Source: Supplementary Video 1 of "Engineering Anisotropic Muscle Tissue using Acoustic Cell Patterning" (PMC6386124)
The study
The authors use ultrasound standing waves to arrange mouse C2C12 myoblasts into parallel lines inside hydrogels, set the gel, then culture the constructs in differentiation medium and examine the tissue that forms.

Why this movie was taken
It is a functional test of patterned tissue at day 7 in 40 mg/mL gelatin methacryloyl (GelMA) gel. The tissue was stained with the calcium dye fluo-4 AM (brighter when calcium rises; shown in grey), kept in Tyrode's solution at 37 °C and point stimulated with 20 ms pulses (40 ± 10 V). Four panels, left to right: unpaced control, 1 Hz, 2 Hz and 4 Hz, labelled at the start; labels and scale bar are absent from the last frame. The panels appear to show the same field, though the paper does not say so. The bright band is presumably an acoustically patterned fibre. Widefield imaging at 250 frames per second; no clock is printed and playback speed is not stated. Scale bar 100 µm.

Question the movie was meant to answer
Does the tissue move or change in brightness during electrical stimulation, and how do the paced panels compare with each other and with the unpaced control?

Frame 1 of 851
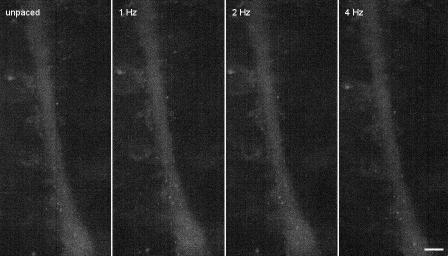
The band is probably a bundle of C2C12 cells that were lined up by sound, held in GelMA and given a week to differentiate. In C2C12 cultures generally, aligned myoblasts fuse into multinucleated myotubes. An electrical pulse depolarises the myotube membrane, the voltage sensor Cav1.1 opens ryanodine receptors, and the sarcoplasmic reticulum releases calcium. That calcium lets myosin pull on actin, and SERCA pumps then clear it so the cell can relax. Fluo-4 reports the calcium step, while displacement of the tissue reports force acting against the gel. Pacing at 1, 2 and 4 Hz asks whether the tissue follows each pulse, and whether calcium clears before the next one arrives.

For now the bundle gives a dim, fairly even signal in all four panels, with no local calcium flare, which fits muscle at or near rest. One frame cannot exclude a moment between transients, and the baseline also depends on dye loading and tissue thickness, so the wider, brighter end need not hold more calcium. The bundle is continuous, but single myotubes and striations are unresolved, so fusion and sarcomere maturity remain open. Small bright spots beside it are probably isolated or rounded cells. They and the bundle sit differently in the 4 Hz panel, so each panel is best compared with its own baseline.

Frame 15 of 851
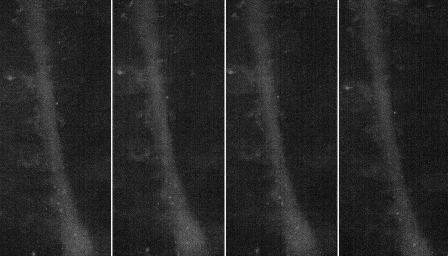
The bundle stays close to rest in all four panels, so no calcium transient or twitch can be claimed yet. Fluo-4 stays at its dim baseline along the whole bundle. The control, 1 Hz and 2 Hz tissues hold their positions. The 4 Hz tissue does not quite: bundle and neighbouring cells together slide very slowly toward the bundle's wider end, by only about 3 µm. That could be gel settling, or the end of recoil from a pulse given before the recording began. The fine texture that changes does so in the control too, so it is image noise and compression rather than calcium activity.

The lack of a twitch is weak evidence against excitability. If each movie frame is one camera frame, only about 56 ms has passed, well short of even the 250 ms between pulses at 4 Hz, so there may have been no stimulus to answer. In skeletal muscle generally, calcium rises within milliseconds of excitation, so a strong synchronous response to a pulse here should have shown. A small response in a few myotubes could be lost in this widefield signal.

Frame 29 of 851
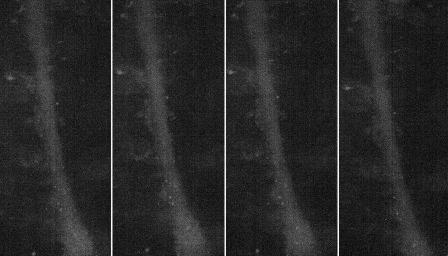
The bundle still gives no calcium transient or twitch in any panel: fluo-4 stays at its dim baseline along its length, and the control, 1 Hz and 2 Hz tissues keep their places. The 4 Hz tissue continues to slide toward the bundle's wider end, now by about 4 µm in all, and it is slowing.

Calcium and movement therefore say different things about what came before. A decelerating slide is what elastic or viscous recoil would look like if a pulse had moved the tissue shortly before the recording, though slow settling of the gel could do the same. Fluo-4 shows no matching decline. In cultured C2C12 myotubes, calcium transients last long enough to sum when stimulation speeds up from 1 Hz to 3 to 5 Hz [PMC5593883], so a bundle recovering from a large recent transient might still be dimming; a small decay could hide in the noise. If movie frames are camera frames, about 112 ms has passed, less than one 4 Hz interval, so the tissue's response to a pulse within the movie remains untested.

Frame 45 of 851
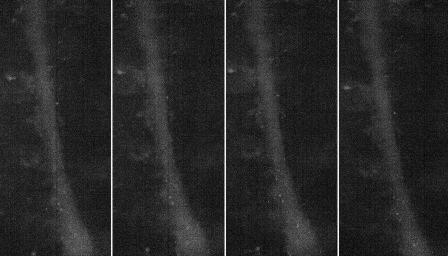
The tissue in the 2 Hz panel makes the first movement that looks like a response. Between frames 33 and 39 the bright cells on and beside the bundle jump about 10 µm along its length, away from its wider end. They have already begun to slide back by frame 45, having recovered about a third of the distance. The control, 1 Hz and 4 Hz tissues do not jump, so this is more than shared jitter.

A twitch is a plausible cause: myotubes shortening would drag the surrounding gel and its cells, and the slower return would be relaxation. Fluo-4 shows no clear brightening along the bundle, however, so the calcium step is not demonstrated. Since cells off the bundle move too, a pulse-linked push on the gel followed by elastic recoil is also possible. Repetition at the 2 Hz interval would tie the motion to pacing. If movie frames are camera frames, the jump took about 20 ms, fast enough for excitation-driven shortening but also about as long as the pulse itself. The 4 Hz bundle may still not have received a pulse within the movie.

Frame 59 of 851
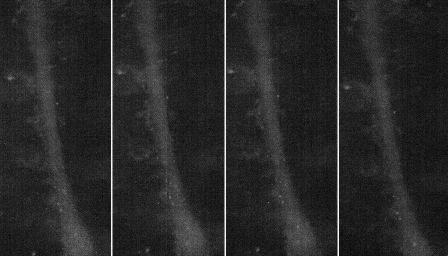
The tissue in the 4 Hz panel now makes a brief movement and largely recovers, an out-and-back cycle resembling a twitch. Between frames 45 and 49 the bundle and its bright cells jump about 23 µm along the bundle's length, away from the wider end. Most of that is undone by 51, and by 59 only about 4 µm remains. The control and 1 Hz tissues stay put. The 2 Hz tissue keeps sliding back and has now recovered well over half of its jump, so its return is much slower than the 4 Hz one.

Shortening myotubes followed by elastic recoil of the gel could produce both, but fluo-4 shows no clear brightening, and cells off the bundle move almost as far as those on it. The gel is therefore being moved as a whole, by contraction or by a direct effect of the pulse. If movie frames are camera frames, the 4 Hz excursion lasted under about 30 ms, short for a C2C12 twitch and close to the 20 ms pulse itself. Repetition at regular intervals would tie it to pacing, but not by itself to muscle contraction.

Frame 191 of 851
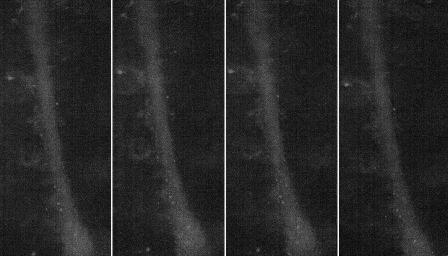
All three paced tissues now move in steps that fit their pulses, while the control stays still. The 1 Hz tissue makes its first kick between frames 151 and 159, only about 5 µm, away from the bundle's wider end, and slides back over the following frames. The 2 Hz tissue is kicked the same way between 151 and 155, about 116 frames after its first jump. The 4 Hz tissue is kicked between 103 and 107 and again between 161 and 165, each about 30 µm and 58 frames apart. If these are camera frames, those spacings lie close to the pulse intervals.

Each 4 Hz kick has two parts: a spike that is mostly over within about four frames, and a residual displacement that decays slowly and is still incomplete at 191. The spike lasts about as long as the pulse and could be its direct effect on the gel; the slow part would suit muscle relaxation or viscoelastic recoil. Recovery is partial, so the tissue's resting position has already moved several micrometres from the wider end. A small step near frame 75 and a second bump near 175 fall between pulses and are unexplained. Fluo-4 shows no clear rise, so calcium release remains undemonstrated.

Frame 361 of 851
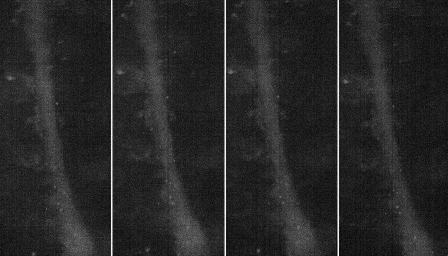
The 4 Hz tissue is kicked along its length by every pulse, and its resting position is stepping away from the bundle's wider end. Kicks come at about frames 221, 279 and 337, 58 frames apart, each about 30 µm followed by a quick partial return and a slow slide. Just before the kick at 337 the tissue still sits about 4 µm farther from the wider end than at 191, although two more intervals have passed. Incomplete relaxation, gel creep or slow slippage could each explain this.

The 2 Hz tissue was kicked between 265 and 271, on schedule, and slides back nearly all the way. The 1 Hz tissue makes no kick here; it goes on sliding back from the one at 153, as expected if its next pulse is still to come. The control is still.

Cells beside the bundle move about as far as those on it, so gel and bundle travel together. The motion is not quite uniform, though: cells nearer the wider end move farther in each kick. The stretch is therefore compressed slightly along its length, which could mean shortening or a push from the wider end. Fluo-4 still shows no clear rise.

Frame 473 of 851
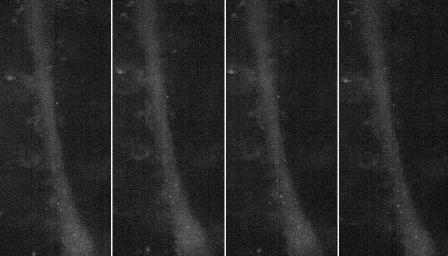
All three paced tissues answer pulses in this interval. The 1 Hz tissue makes its second kick between frames 383 and 387, about 232 frames after its first, and does not slide all the way back. The 2 Hz tissue is kicked at the same time, on schedule. The 4 Hz tissue is kicked between 393 and 397 and between 451 and 455, still one response per 58-frame interval. Its excursions, about 25 to 28 µm, are somewhat smaller than the earlier ones of about 30 µm or more.

Before the kick at 453 the 4 Hz tissue has returned to where it stood before the one at 395, so in this cycle recovery just fits the interval. That place is nevertheless well ahead of its starting position, so the accumulated shift has paused rather than reversed.

Cells on the bundle and just beside it move together, with those nearer the wider end going slightly farther, so gel and bundle are deformed as one. Fluo-4 does not clearly rise from 455 to 473, when a strong local calcium transient should still be visible. The control is still.

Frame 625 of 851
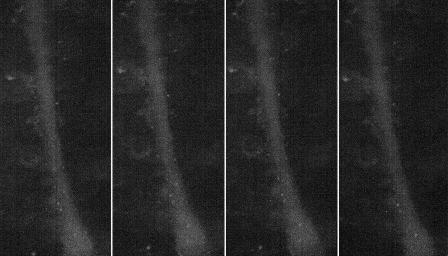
All three paced tissues keep following their pulses. The 1 Hz tissue makes its third kick between frames 615 and 621, about 232 frames after the second, from a resting position already displaced by the earlier ones; the control has not moved. The 2 Hz tissue is kicked between 499 and 503 and again between 615 and 619, five intervals of about 116 frames after its first jump, so capture looks regular. The 4 Hz tissue is kicked between 509 and 513 and between 567 and 571, and the next kick is just beginning at 625. Its excursions are now about 25 µm, less than the 30 µm or more seen earlier; weaker contraction or a stiffening gel could do this.

After each 4 Hz kick the tissue slides back over roughly 40 frames but not quite to its start, so its resting position has moved a further 8 µm or so across the two cycles.

Fluo-4 still does not clearly rise after these kicks, and cells beside the bundle move with it. Contraction of the bundle and a direct effect of the pulse on the gel both remain possible; this stretch gives no evidence of its own calcium release.

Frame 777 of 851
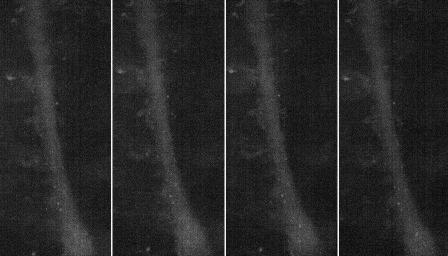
The 1 Hz tissue slides back most of the way from its kick near 617 and settles by about frame 720, while the control holds still. It does not regain its earlier resting place, so even with the longest interval the tissue keeps part of each displacement. That points to gel creep or slippage rather than simply too little time to relax.

The 2 Hz tissue is kicked between 731 and 737, one 116-frame interval after its last. The 4 Hz tissue is kicked between 625 and 629, 683 and 687, and 741 and 745, still one response per pulse. These excursions shrink from about 24 to 19 µm, so capture holds but amplitude fades. If these are twitches, they remain separate instead of summing into a sustained contraction; fatigue, or a gel that has shifted and stiffened, could explain the smaller motion.

Cells on and beside the bundle still move together, those nearer the wider end a little farther, and fluo-4 does not clearly rise after the kicks. Pacing drives the motion, but muscle shortening as its cause remains unproven, because a direct effect of each pulse on the gel would follow the same timing.

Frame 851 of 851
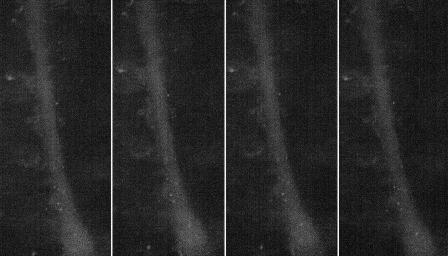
The 1 Hz and 2 Hz tissues are both kicked at the very end, between frames 845 and 851, away from the bundle's wider end, while the control holds still. For the 1 Hz tissue this comes about 232 frames after its last kick, twice the 2 Hz spacing, so both tissues are on schedule. The 4 Hz tissue is kicked between 797 and 803, also on schedule, then slides back more than half way by 826 and about four fifths of the way by 851. This excursion, about 16 µm, is clearly smaller than the 4 Hz tissue's early ones, so capture persists while amplitude fades.

The last frame comes only a few frames into the 1 Hz and 2 Hz kicks, too early to judge a calcium response to them. The 4 Hz kick gives a fuller test, and fluo-4 stays flat after it. Cells on and beside the bundle still move together. The movie therefore shows pacing-locked motion at all three rates, without fusion of responses and without visible calcium release. Contraction pulling on the gel is plausible, and a direct effect of the pulse on gel or bath is not excluded; blocking myosin with blebbistatin would separate them.

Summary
The bundle is probably aligned C2C12 muscle cells in GelMA. In skeletal muscle generally, a pulse depolarises the membrane, the sarcoplasmic reticulum releases calcium, myosin shortens the cell and SERCA clears the calcium. Here only pulse-timed movement is visible.

The unpaced tissue stays in place throughout. All three paced tissues are kicked away from the bundle's wider end and slide back. The 1 Hz tissue is kicked four times (about frames 153, 385, 617 and 849, 232 apart), the 2 Hz tissue eight times (from about 37, 116 apart; 0.46 s if these are camera frames) and the 4 Hz tissue 14 times (from about 47 to 800, 58 apart).

Kicks are about 5 µm at 1 Hz and 10 µm at 2 Hz. At 4 Hz they are mostly about 30 µm early, falling to about 16 µm by the end. The tissue does not fully return between pulses, so its resting position steps away from the wider end: by about 5 µm at 1 Hz, 6 µm at 2 Hz and 50 µm at 4 Hz. Fluo-4 shows no transient.

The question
Yes for movement, no for brightness. Paced tissue moves once per pulse interval at 1, 2 and 4 Hz and the control does not, and the motion is larger at higher rates. Size is already larger in the first kicks recorded at 4 Hz, so it need not come from summation; electrode position or voltage may have differed. Averaged over pulses and followed with the moving tissue, bundle fluorescence changes by less than 1%, where even a 5% rise would have been plain. For comparison, pulses roughly doubled fluo-8 fluorescence in C2C12 myotubes on dishes [PMC3534077]. Because gel beside the bundle travels with it, the movie establishes movement locked to pacing, not contraction of this muscle.

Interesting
1. The resting position ratchets forward in every paced panel. At 1 Hz the tissue has four times as long to recover as at 4 Hz, yet still keeps about a third of each kick, which argues against too short a rest as the only cause. Gel creep or slippage are likelier. I am confident of the drift, not its cause. Fixed beads and a recording after pacing stops would help.

2. Each 4 Hz kick has two phases: a spike lasting a few frames, then a slow slide back with a time constant of roughly 30 frames (about 0.12 s), similar at 1 and 2 Hz. The spike could be a direct effect of the 20 ms pulse on gel or bath, and the slide either muscle relaxation or gel recoil. I am confident of the phases. Varying pulse width, with a cell-free gel and blebbistatin as controls, would separate the causes.

3. Tissue near the wider end moves farther than tissue near the narrow end, by about a third to a half or more at 1 and 2 Hz and less at 4 Hz, on and off the bundle alike. Each kick thus compresses the stretch by a few tenths of a percent. A rigid slip of the sample would not do that, and muscle pulling from beyond the narrow end should stretch it instead. A push from the wider end, or slight shortening here, fits better. I am fairly sure of the gradient; a wider view including the electrode would show where the motion starts.

4. The tissue moves without a visible fluo-4 rise. The motion may be passive, or transients may be too weak or too few to see in widefield. Caffeine, to test calcium stores and dye response, would address this.

